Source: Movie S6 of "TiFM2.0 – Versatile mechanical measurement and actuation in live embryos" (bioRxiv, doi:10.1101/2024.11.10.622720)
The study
The authors build a tissue force microscope that inserts a soft cantilever probe vertically into live embryos, moves its holder with a piezo motor and tracks the probe tip by imaging, to measure and impose forces in tissues.

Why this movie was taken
It gives representative raw images of the probe tip driven by an oscillating input. Three labelled panels are stacked: water (top, no tissue), notochord (middle) and presomitic mesoderm, PSM (bottom), the last two in live chicken embryos at stage HH9-10. The same drive is used in each: sine wave, 10 V, 0.5 Hz, probe force constant 0.2 N/m. Tissue insertion depth is about 70 µm. The view is from below on a wide-field microscope; greyscale, with no fluorescent marker stated for this movie. Scale bar 20 µm. The caption gives the clock as minutes:seconds:ms; it runs from 00:00:00 to 02:59:30 over 360 frames, but the frame interval is not stated and the last clock field is unclear.

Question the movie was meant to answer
How does the probe tip move in each of the three settings under the same drive, and does its movement differ between them?

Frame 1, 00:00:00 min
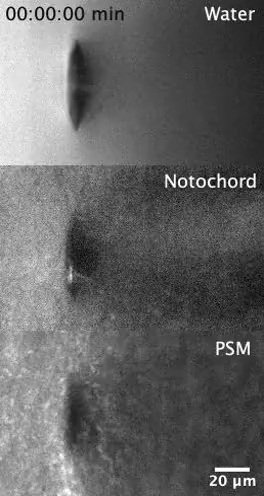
Two embryonic tissues are about to be pushed by the same soft probe, with water showing how it moves when no tissue resists. At HH9-10, the chick notochord is a midline rod of tightly packed cells wrapped in a laminin- and collagen-rich sheath. It signals to its neighbours and stiffens the elongating axis. The presomitic mesoderm (PSM) flanks it as looser mesenchyme, whose motile cells sit in a fibronectin- and hyaluronan-containing matrix before condensing into somites.

When the holder moves, the cantilever pushes the tissue, and the tip travels only as far as cell cortices, adhesions, matrix and interstitial fluid yield. At 0.2 N/m, each micrometre of bending means about 0.2 µN of force. Elastic resistance should shrink the tip's swing, while viscous flow or cell rearrangement should make it lag. At 0.5 Hz, each 2-second cycle is probably too short for much active cell remodelling.

The probe, seen end-on as a dark lens roughly 50 µm long, starts at nearly the same position in all three settings. It is sharp in water but blurred by overlying tissue in the embryos. Granular PSM texture reaches its edge, suggesting close contact, while individual notochord cells are unresolved. One frame cannot reveal motion or preload.

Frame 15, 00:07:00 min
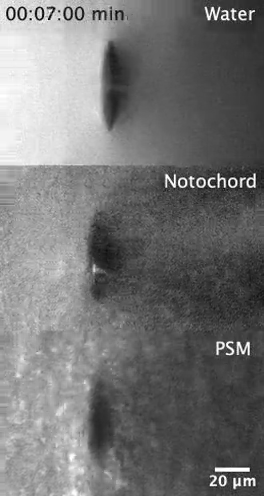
Both tissues are resisting the outward drive, so the probe cannot carry its full stroke through them. In water the tip travels about 20 µm, while in the notochord and PSM it travels only about 14 µm. If the water stroke approximates holder travel and the recordings begin at the same point of the drive, the missing 6 µm is cantilever bending, or roughly 1.2 µN of load carried by cortices, adhesions, matrix and trapped fluid.

All three tips advance in small jumps with pauses of three or four frames, in water as well as in tissue. A pause is therefore probably one recorded image being held, so it shows neither tissue sticking nor a viscous lag, and no tip turns back here.

PSM granules on both sides of the probe move outward with it, by about 5-7 µm within 35 µm of its edge, and no gap opens behind it. The mesenchyme is thus carried along over a wide zone rather than torn. The two tissues' strokes are too similar here to rank their stiffness, despite their different architecture. A 0.5 Hz drive would not need minutes for one sweep, so the clock probably does not read literal minutes.

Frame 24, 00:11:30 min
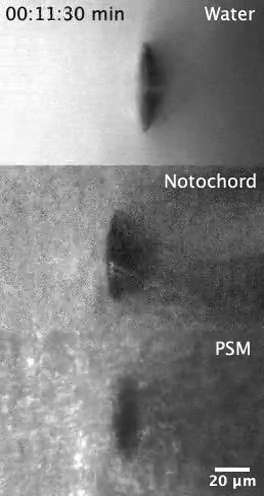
The tissues are still being pushed the same way, and the notochord now yields less than the PSM. The tip advances another 22 µm in water and 14 µm in the PSM, but only 11 µm in the notochord. None of the tips has turned back. Since the start the totals are about 42, 28 and 24-25 µm, so the shortfall behind water is growing in both tissues, as expected if cortices, adhesions and matrix store more elastic load the further they are strained.

The notochord probe's dark shadow broadens on the side it is moving toward. The out-of-focus shaft above the tip probably leads there, because the holder moves on while packed cells hold the tip back; a change of tilt would look the same.

PSM granules behind the probe follow it by about 4-5 µm, and those 25 µm ahead by about 8 µm, without a visible tear. Strain is therefore spreading through cell contacts and matrix on both sides. One part of a sweep cannot separate stiffness from viscosity.

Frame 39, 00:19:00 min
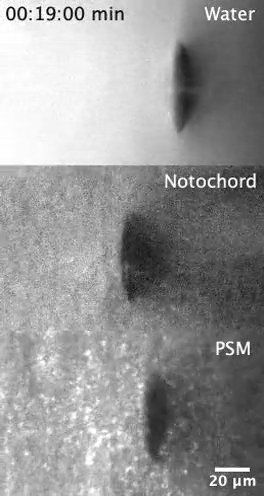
The same outward push continues, and the PSM now yields to the probe far more than the notochord does. The tip covers about 20 µm in water and 18-19 µm in the PSM, but only about 9 µm in the notochord. Since the start the totals are about 62, 47 and 33 µm. If water approximates holder travel, the elastic load has changed by roughly 3 µN in the PSM and 6 µN in the notochord. Tight cell packing and the sheath probably restrict notochord deformation, whereas PSM cells can slide through looser matrix.

Water and notochord are slowing toward a turn while the PSM tip is still moving faster. This could be viscous delay in the PSM or a recording that starts later in the drive cycle, so its large step is not by itself a sign of softening.

PSM granules follow by about 7-8 µm behind the probe and 9-12 µm ahead of it, without a visible gap, as expected of connected, deforming tissue. The notochord probe's shadow stays broad on the advancing side, which still fits a shaft leading its tip.

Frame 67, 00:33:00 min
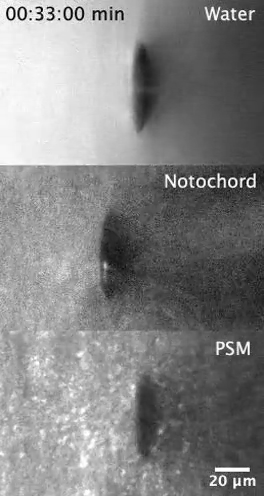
The tissues reach their outward limit and are now being driven back. The whole outward sweep was about 64 µm in water, 50 µm in the PSM and 33-34 µm in the notochord, so under the same drive the notochord gives way least. Packed cells in a sheath probably resist more than loose mesenchyme.

Water and notochord tips reverse together near clock 00:21:30. The PSM carries its tip about 4 µm further before reversing near 00:24:30. By the end the tips have come back about 26, 13 and 8 µm in water, notochord and PSM, all still moving. The PSM's late turn could mean viscous cell sliding and fluid flow, or simply a recording started at another point of the drive; one turn cannot tell them apart.

PSM granules 10-50 µm from the probe go out with it by about 2 µm and retreat by about 5-6 µm, so the tissue remains coupled to it.

The notochord probe's broad shadow narrows on the return, while the probe's shadow in water does not change. A shaft that bends ahead of its loaded tip explains this well, although tilt could add to it.

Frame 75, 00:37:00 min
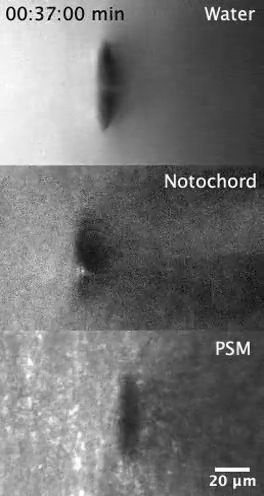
Both tissues are still being driven back the same way. The tip moves another 20 µm in water, 12-13 µm in the notochord and 10 µm in the PSM. Since reversing, they have returned about 46, 25 and 18 µm. The PSM's small share reflects its later turn, so it does not show that the PSM holds the probe back most.

Much of the notochord's travel comes in one step of about 8 µm near clock 00:33:30-00:34:00. The surrounding tissue texture jumps the same way by about 3-5 µm in that instant, and the brightness changes too. A few recorded frames are probably missing there, which explains the step better than cells suddenly yielding or a sheath tightening afterwards.

PSM granules ahead of the probe move about 4-5 µm, and those next to it about 7 µm, against 10 µm for the tip. This tissue is probably compressed and sheared close to the probe while a wider zone is carried along through cell contacts and matrix.

Every tip, even in water, moves in small jumps and pauses, so held images explain the jumps better than tissue sticking and slipping.

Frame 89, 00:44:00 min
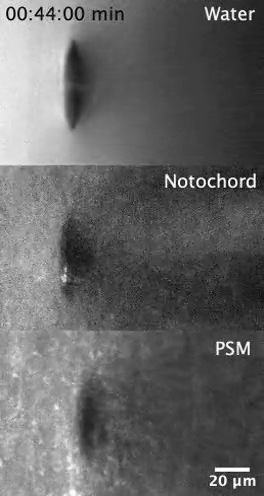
The PSM now gives way over a long distance while the notochord nears the limit of its swing. In this interval the tip moves about 19-20 µm in water, 24 µm in the PSM and only 7-8 µm in the notochord. Since reversing, the totals are about 65, 42 and 33 µm. The notochord tip barely creeps by the end, consistent with packed cells and sheath resisting further strain, but mainly with the drive turning, because its recording appears to have skipped ahead by a few frames. The PSM tip slows too, while water is nearly at its limit.

PSM granules about 20-30 µm ahead of the probe shift about 7-8 µm, and those within 10 µm about 12 µm, as the tip closes on them. Roughly a third to a half of its travel is thus passed on to the tissue in front; the rest is probably taken up by compression and shear next to the probe, with cells and fluid displaced around it. Granules 50 µm away still move about 5-6 µm. No open gap appears behind the probe, but blurring there would hide a small one.

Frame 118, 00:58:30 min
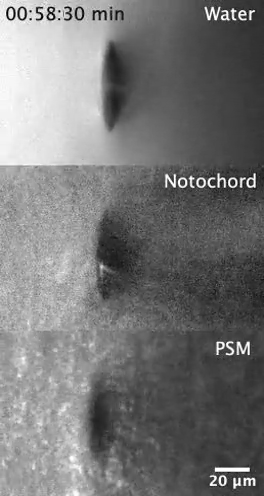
The tissues have reached one end of their swing and are now being driven back out, and the completed return shows the notochord resisting more than the PSM. Turn to turn, the tips covered about 68 µm in water, 49-50 µm in the PSM and 33-34 µm in the notochord. If water approximates holder travel and elastic resistance dominates, the notochord is two to three times as stiff locally, as tight cell packing and a sheath would predict.

The notochord tip turns first, near clock 00:45:30, then water near 00:47:30. The PSM is pushed another 6-7 µm before turning near 00:50:00. By the end they have come back about 18, 24 and 13-14 µm, all still moving. A passive notochord should not turn before its drive. It turned together with water at the outward limit, so its lead probably comes from the frames missing near 00:34:00, and turn times cannot be read as elasticity or viscosity.

PSM granules near the probe move about 4 µm back and then 6-7 µm out with it, and no gap opens, so cells and matrix probably stay connected. The notochord probe's shadow is about 15 µm wide at the return limit and was about 27 µm at the outward one. In water it stays near 13 µm, so tissue load probably bends the cantilever.

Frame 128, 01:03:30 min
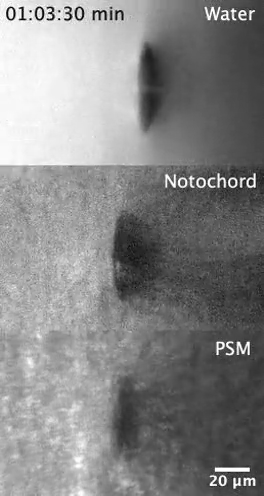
The PSM keeps yielding to the outward push, while the notochord is approaching the end of its swing. In this interval the tip advances about 20 µm in water, 13-15 µm in the PSM and 10 µm in the notochord. Since turning, the totals are about 45, 27-28 and 27-28 µm. The notochord has therefore covered about 80% of its earlier 33-34 µm stroke, against roughly 55-65% in both the PSM and water. Its smaller step fits a drive nearing its turn in a recording that runs ahead of the others, so it is not by itself evidence of greater stiffness.

PSM granules from 10 to 40 µm behind the probe all shift by about 4 µm, as do those 25-50 µm ahead of it. This is about a third of the probe's travel and hardly changes with distance. A broad piece of mesenchyme therefore seems to be carried along together, probably through cell contacts and matrix, while most of the shear is confined close to the probe, where cells or fluid likely refill the space behind it. No gap opens, although the PSM image blurs late and could hide a small one.

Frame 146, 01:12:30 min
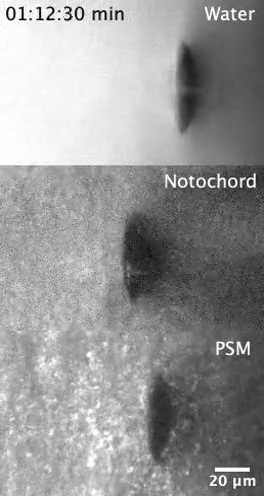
The notochord has reached the limit of this outward push, while the PSM is still giving way but slowing. The notochord tip creeps only about 6 µm, then stalls, completing a stroke of about 33-34 µm. The PSM tip moves another 20 µm and water about 22-23 µm, for totals of about 48 and 68 µm, with the PSM still edging forward. The notochord's outward stroke equals its previous return, so most of its deformation appears recoverable, probably borne by cell cortices, adhesions and matrix. It still allows the smallest stroke, as expected if tight packing and its sheath resist strain.

The notochord probe's shadow broadens again on the advancing side, so the shadow's middle travels further than the tip edge. This fits a shaft leading a tip that the tissue holds back.

PSM granules 10-50 µm behind the probe shift roughly 8-10 µm with it, those ahead 11-14 µm, and no gap opens. This mesenchyme seems to transmit strain across the whole field while shearing nearby, though its returning focus makes the shifts approximate.

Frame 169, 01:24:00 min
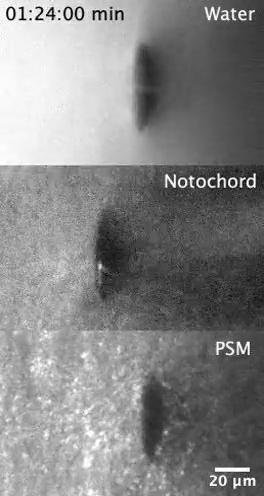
The tissues have passed the outward limit and are being driven back after a second outward stroke. The PSM yields 1-2 µm more before turning near clock 01:16:30, for a stroke of about 50 µm against 68 µm in water and 33-34 µm in the notochord. If water approximates holder travel and resistance is mostly elastic, local stiffness is roughly 0.07 N/m in the PSM and 0.2 N/m in the notochord. Loose mesenchyme probably strains more easily than packed, sheathed cells.

All three tips leave the turn slowly. By the end they have returned about 25 µm in water, 16-17 µm in the notochord and 5 µm in the PSM. PSM granules drift back by about 4 µm, nearly as far as the tip itself, with no gap visible, so cells and matrix apparently stay coupled.

The turning order, notochord, water, then PSM, repeats, with the PSM again about 3 clock units behind water. That steadiness fits either fixed recording offsets or viscous PSM lag. The notochord's lead of about 2 units was absent at the first outward turn and appeared only after frames were apparently lost from its recording, so it says nothing about the tissue.

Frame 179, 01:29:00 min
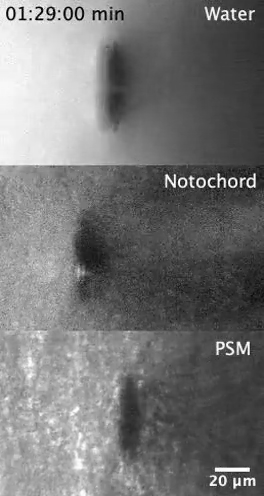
The tissues are repeating their previous return stroke almost exactly, so neither shows measurable softening or stiffening after a full cycle. The tip moves about 20 µm in water, 9-10 µm in the notochord and 13 µm in the PSM. Totals since the turn are about 44, 25-26 and 18-19 µm. Water and PSM are where they were at clock 00:37:00, equally long after their own turns, and the notochord matches too once its skipped frames are counted. Cell cortices, adhesions and matrix are probably deforming recoverably, without the ongoing tearing or lasting cell rearrangement that would change successive strokes.

PSM granules ahead of the probe move about 6-8 µm, roughly half its travel, and those 50 µm away still move 5-6 µm. The mesenchyme is therefore probably being carried along while it compresses and shears near the probe.

The water tip advances in roughly 7 µm steps, and its doubled outline joins successive positions, so blended frames explain the jumps better than stick-slip. The small PSM total again reflects its late turn, so it does not indicate greater stiffness.

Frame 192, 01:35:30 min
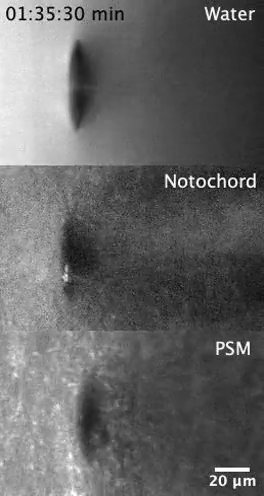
The notochord is near the limit of its second return stroke, while the PSM is still giving way. The notochord tip moves another 7 µm and almost stalls, for a total near 33 µm, the same as its previous return and its last outward stroke. The PSM tip covers about 24 µm, for roughly 43 µm, and is still moving. Water adds about 21-22 µm, slowing near 64-65 µm. This repeat supports recoverable deformation of cortices, adhesions and matrix, with packed, sheathed notochord cells probably resisting more than loose mesenchyme. Matching strokes argue against progressive damage but do not exclude viscous loss within each cycle.

PSM granules 20-50 µm ahead of the probe shift some 6-9 µm as it closes on them, while those within 10 µm shift about 15 µm. The tissue between is probably compressed and sheared, with cells or fluid slipping around the probe. Texture lies directly behind it with no open gap, though the focus changes.

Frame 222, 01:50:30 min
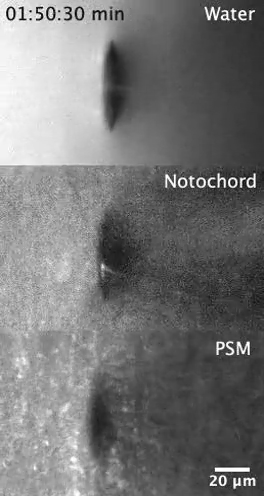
Both tissues have reached the end of this return and are being pushed outward again. The PSM first gives another 6-7 µm, for a stroke of about 50 µm, against 33-34 µm in the notochord and 68 µm in water. The same ranking and nearly the same tissue strokes as last cycle suggest recoverable strain in cortices, adhesions and matrix, with sheathed, tightly packed notochord cells probably still resisting most.

The notochord turns near clock 01:37:30, water near 01:39:30 and the PSM near 01:42:00. From those turns they then advance about 18-19, 24-25 and 14 µm, so the PSM's smaller gain reflects its late turn. Like turns recur every 52 clock units in all three settings. If that is the 2-second drive cycle, the PSM's delay behind water is roughly 0.1 s, compatible with viscous cell sliding and fluid flow, or with unmatched recording starts.

PSM granules near the probe go back about 4 µm with its last return and then out by 6-9 µm, and no gap opens. The mesenchyme probably shears and refills around the probe while staying attached to it.

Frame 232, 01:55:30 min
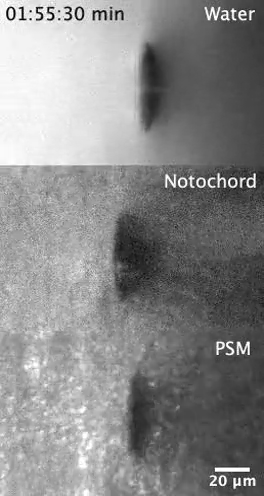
The PSM appears to give way readily to the outward push, but much of its gain is not tissue behaviour. The tip advances about 22 µm in the PSM, 21 µm in water and 9-10 µm in the notochord, for totals since turning of roughly 36, 45 and 28 µm. Water and notochord match the same point one cycle earlier (01:03:30), so notochord cortices, adhesions and sheath are probably still straining recoverably.

The PSM is some 8-10 µm ahead of that matched point because it jumps about 11 µm in a single step near clock 01:55:00. Granules across the whole PSM view, even more than 60 µm from the probe, jump 3-5 µm outward in the same instant, with the usual ratio to the tip. Missing frames explain this well. Softening or a slip between cells should instead free the tip without pulling the tissue along.

Over the interval PSM granules behind the probe shift about 7-9 µm, roughly a third of its travel. The widening space fills with texture and no open gap appears, so the loose mesenchyme is probably stretching, shearing and refilling behind the probe, although changing focus makes the granule shifts approximate.

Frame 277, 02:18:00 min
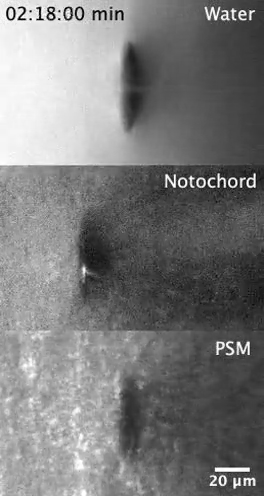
The tissues finish this outward push and are driven back. The notochord yields only about 5 µm more before turning near clock 02:02:00, for a stroke of 33-34 µm. The PSM yields about 13 µm, reaching about 50 µm, against 68 µm in water. Both tissues repeat their earlier outward strokes, so packed notochord cells and sheath probably still strain recoverably and resist most.

The PSM now turns near 02:06:00, together with water near 02:05:30, whereas it turned about 3 clock units late before. That change follows its jump at 01:55:00, which points to missing recording time, so the earlier delay is weak evidence for viscous lag. The notochord's lead over water has grown to 3-4 units, probably because more of its frames are missing around this turn.

By the end the tips have returned about 32 µm in water, 23 µm in the notochord and 18 µm in the PSM. PSM granules 10-40 µm from the probe go out 6-8 µm and back 8-10 µm, roughly half its travel, so cells and matrix stay coupled.

The bright streak on the notochord probe's edge sharpens again on the return, as it did in each earlier one. Its dependence on position in the cycle fits a glint from tilt, or attached material; it does not establish a tear.

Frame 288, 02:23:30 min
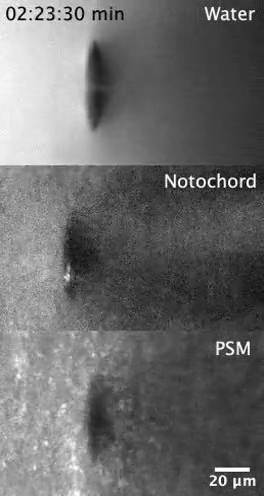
The PSM now gives way along most of the return stroke while the notochord runs into its limit. The tip moves about 20 µm in water, 18-19 µm in the PSM and 9 µm in the notochord, for totals since turning near 53, 36 and 32 µm. The notochord covers more than half of its step early and then creeps, close to its previous 33-34 µm returns. Its packed cells and sheath are probably still straining recoverably, although a drive nearing its turn, in a recording that runs ahead of the others, also slows it.

PSM granules 20-30 µm ahead of the probe shift about 6-7 µm as the gap to them narrows, roughly a third of the probe's travel; those 50 µm away shift nearly 5 µm and those within 10 µm about 11 µm. Cells and fluid next to the probe are therefore probably squeezed or sheared around it, while the wider tissue is carried along, unless those granules lie in another plane. Granular texture follows directly behind it without an open gap.

The bright streak breaks into spots but stays on the notochord probe's leading edge, fitting attached material or a glint better than a fixed tissue feature.

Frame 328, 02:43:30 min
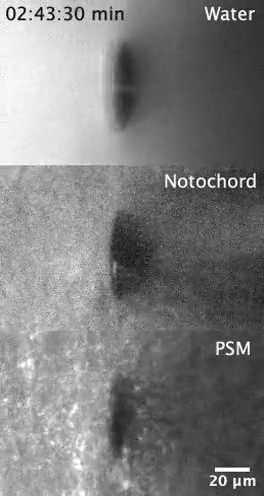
Both tissues finish the third return stroke and are driven outward again, with no visible sign that repeated loading has weakened them. The notochord yields only another 1-2 µm before turning near clock 02:27:00, for a stroke of about 33 µm. The PSM gives about 12 µm more, for about 49 µm, and now turns with water near 02:31:30; water completes about 68 µm. These strokes match earlier returns, so cortices, adhesions and matrix probably still recover most of their strain, and the packed, sheathed notochord again permits the smallest swing. With no delay left between PSM and water, its earlier late turns were probably a recording offset rather than viscous lag.

From their turns the tips then advance about 31 µm in water and 25 µm in both tissues, all still moving. The notochord's large share reflects its early turn, not softening.

PSM granules 20-40 µm behind the probe move some 5-6 µm back, then 9-11 µm out, roughly 40% of the probe's own movement. The mesenchyme thus stays coupled while probably shearing locally; no open gap appears, though focus shifts near the turn. The bright spots stay on the notochord probe's edge through reversal, favouring attached material or a glint.

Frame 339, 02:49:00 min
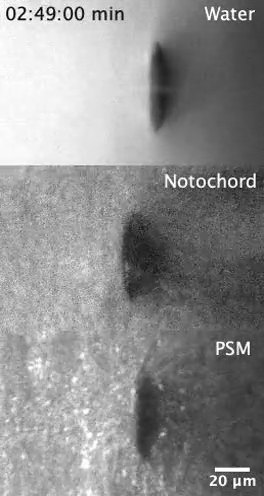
The notochord is approaching its outward limit while the PSM keeps yielding. The tip advances about 21 µm in water, 15 µm in the PSM and 7 µm in the notochord, for totals since turning near 52, 40 and 32 µm. The notochord's slow gain fits packed cells and sheath resisting further strain, but also its early turn; its previous outward strokes reached 33-34 µm, so it is almost there.

PSM granules behind the probe follow by about 5-7 µm, roughly a third to a half of its travel, and those ahead move 6-10 µm. Granules 20 and 50 µm behind move about equally, so most shear or stretch is probably concentrated near the probe, while cell contacts and matrix carry the wider tissue along. Texture fills the widening space without an open gap. A faint dark line emerges from one end of the PSM probe, perhaps a crease in strained tissue, though focus could also reveal it; a fainter one appeared there around 01:57:00, at a similar point of the previous outward push.

The streak on the notochord probe fades to small spots on its trailing edge, as in earlier outward pushes, so a tilt-dependent glint remains plausible.

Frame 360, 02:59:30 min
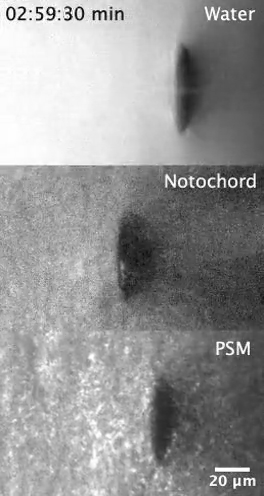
Both tissues end the movie at or just past the outward limit, so the movement does differ under the same drive: most in water, less in the PSM, least in the notochord. The notochord yields only 1-2 µm more, stalls near clock 02:51-02:54 and returns about 4 µm, after a stroke of about 33 µm. The PSM gives about 9 µm, mostly early, and stops near 49 µm; water peaks near 68 µm around 02:58.

The PSM has no clear turn before the movie ends, and it flattens out together with water. These strokes stay close to earlier outward ones, so cortices, adhesions and matrix probably still carry recoverable strain. Treating water as holder travel and resistance as elastic gives roughly 0.07 N/m for the PSM and 0.2 N/m for the notochord, probably reflecting loose mesenchyme versus packed, sheathed cells.

PSM granules behind the probe follow by about 5-6 µm, over half its travel, without an open gap. The dark line at the PSM probe is gone within about ten frames of appearing, so focus explains it better than a lasting crease.

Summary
A soft cantilever imposes motion on tissue, and the tip moves only as far as cell cortices, adhesions, matrix and interstitial fluid yield. The movie shows about three and a half drive cycles, repeating every 52 clock units in all three settings (2 s if that is one cycle). In water the outward limits fall near clock 00:21:30, 01:13:30, 02:05:30 and 02:57:30, and the return limits near 00:47:30, 01:39:30 and 02:31:30.

Turn to turn, the tip covers about 68 µm in water, 49-51 µm in PSM and 33-35 µm in notochord, nearly the same outward and back in every stroke. PSM granules move back and forth with the probe without an open gap, so the tissue strains and recovers. Packed cells and a sheath probably restrain the notochord more than loose mesenchyme restrains the PSM.

The tissue recordings contain gaps. The notochord jumps near 00:34:00 and probably loses more frames near 02:02:00; the PSM jumps near 01:55:00. These jumps are not sudden yielding.

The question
The movement differs. All three tips oscillate at the same rate, but the swing is largest in water, smaller in PSM (about three quarters of water) and smallest in notochord (about half). The movie answers this clearly for amplitude: the ranking holds in every full stroke. Comparing 00:00:00 with 02:59:30 shows the outward extent, about 63, 50 and 31 µm, though the notochord has already begun returning.

It does not answer timing. The PSM turned about 3 clock units after water until its gap and with water afterwards; the notochord turned with water at first and led it only after its own gap. Lag therefore cannot be read as viscosity. If water equals holder travel and resistance is elastic, local stiffness is roughly 0.07 N/m in PSM and 0.2 N/m in notochord, from one recording each. That conversion has limits: in the study's gel movie (Movie S5) the tip's swing shrinks as the gel stiffens, then reverses direction in the two stiffest gels.

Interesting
1. PSM granules tens of micrometres away follow the probe by about a third to a half of its travel (18-20 µm per stroke at 20-30 µm behind it), and those at the edge of view still move 13 µm or more. Shear seems concentrated beside the probe while cell contacts and matrix carry a wide piece of tissue. Notochord texture behind its probe moves about 15 µm, near half its tip's travel, but with low contrast. Confidence is moderate, since focus changes. Chick PSM has a fibronectin matrix (PMC9266262); membrane-labelled embryos with disrupted fibronectin or cadherin could map the strain.

2. The notochord probe's shadow widens from about 15 µm at the return limit to 27 µm at the outward limit (00:22:30, 01:14:30), while in water it stays near 13 µm; in PSM it changes by only about 4 µm. The shaft probably leads a tip held back by tissue, which would be a direct view of the load. Confidence is moderate, since tilt and tissue optics could contribute. Recording holder and tip together, or focusing along the shaft, would test it and would also give true phase lags.

3. Neither tissue's stroke grows, although the tip moves 33-50 µm each way. Most strain seems recoverable on this scale of seconds; chick axes compressed for about 5 minutes recoil only partly (PMC11466625). Confidence is moderate over these few cycles. Many more cycles, followed by a rest and imaging of cell neighbours, would reveal fatigue or rearrangement; blebbistatin or sheath digestion would test whether actomyosin or sheath restores shape.

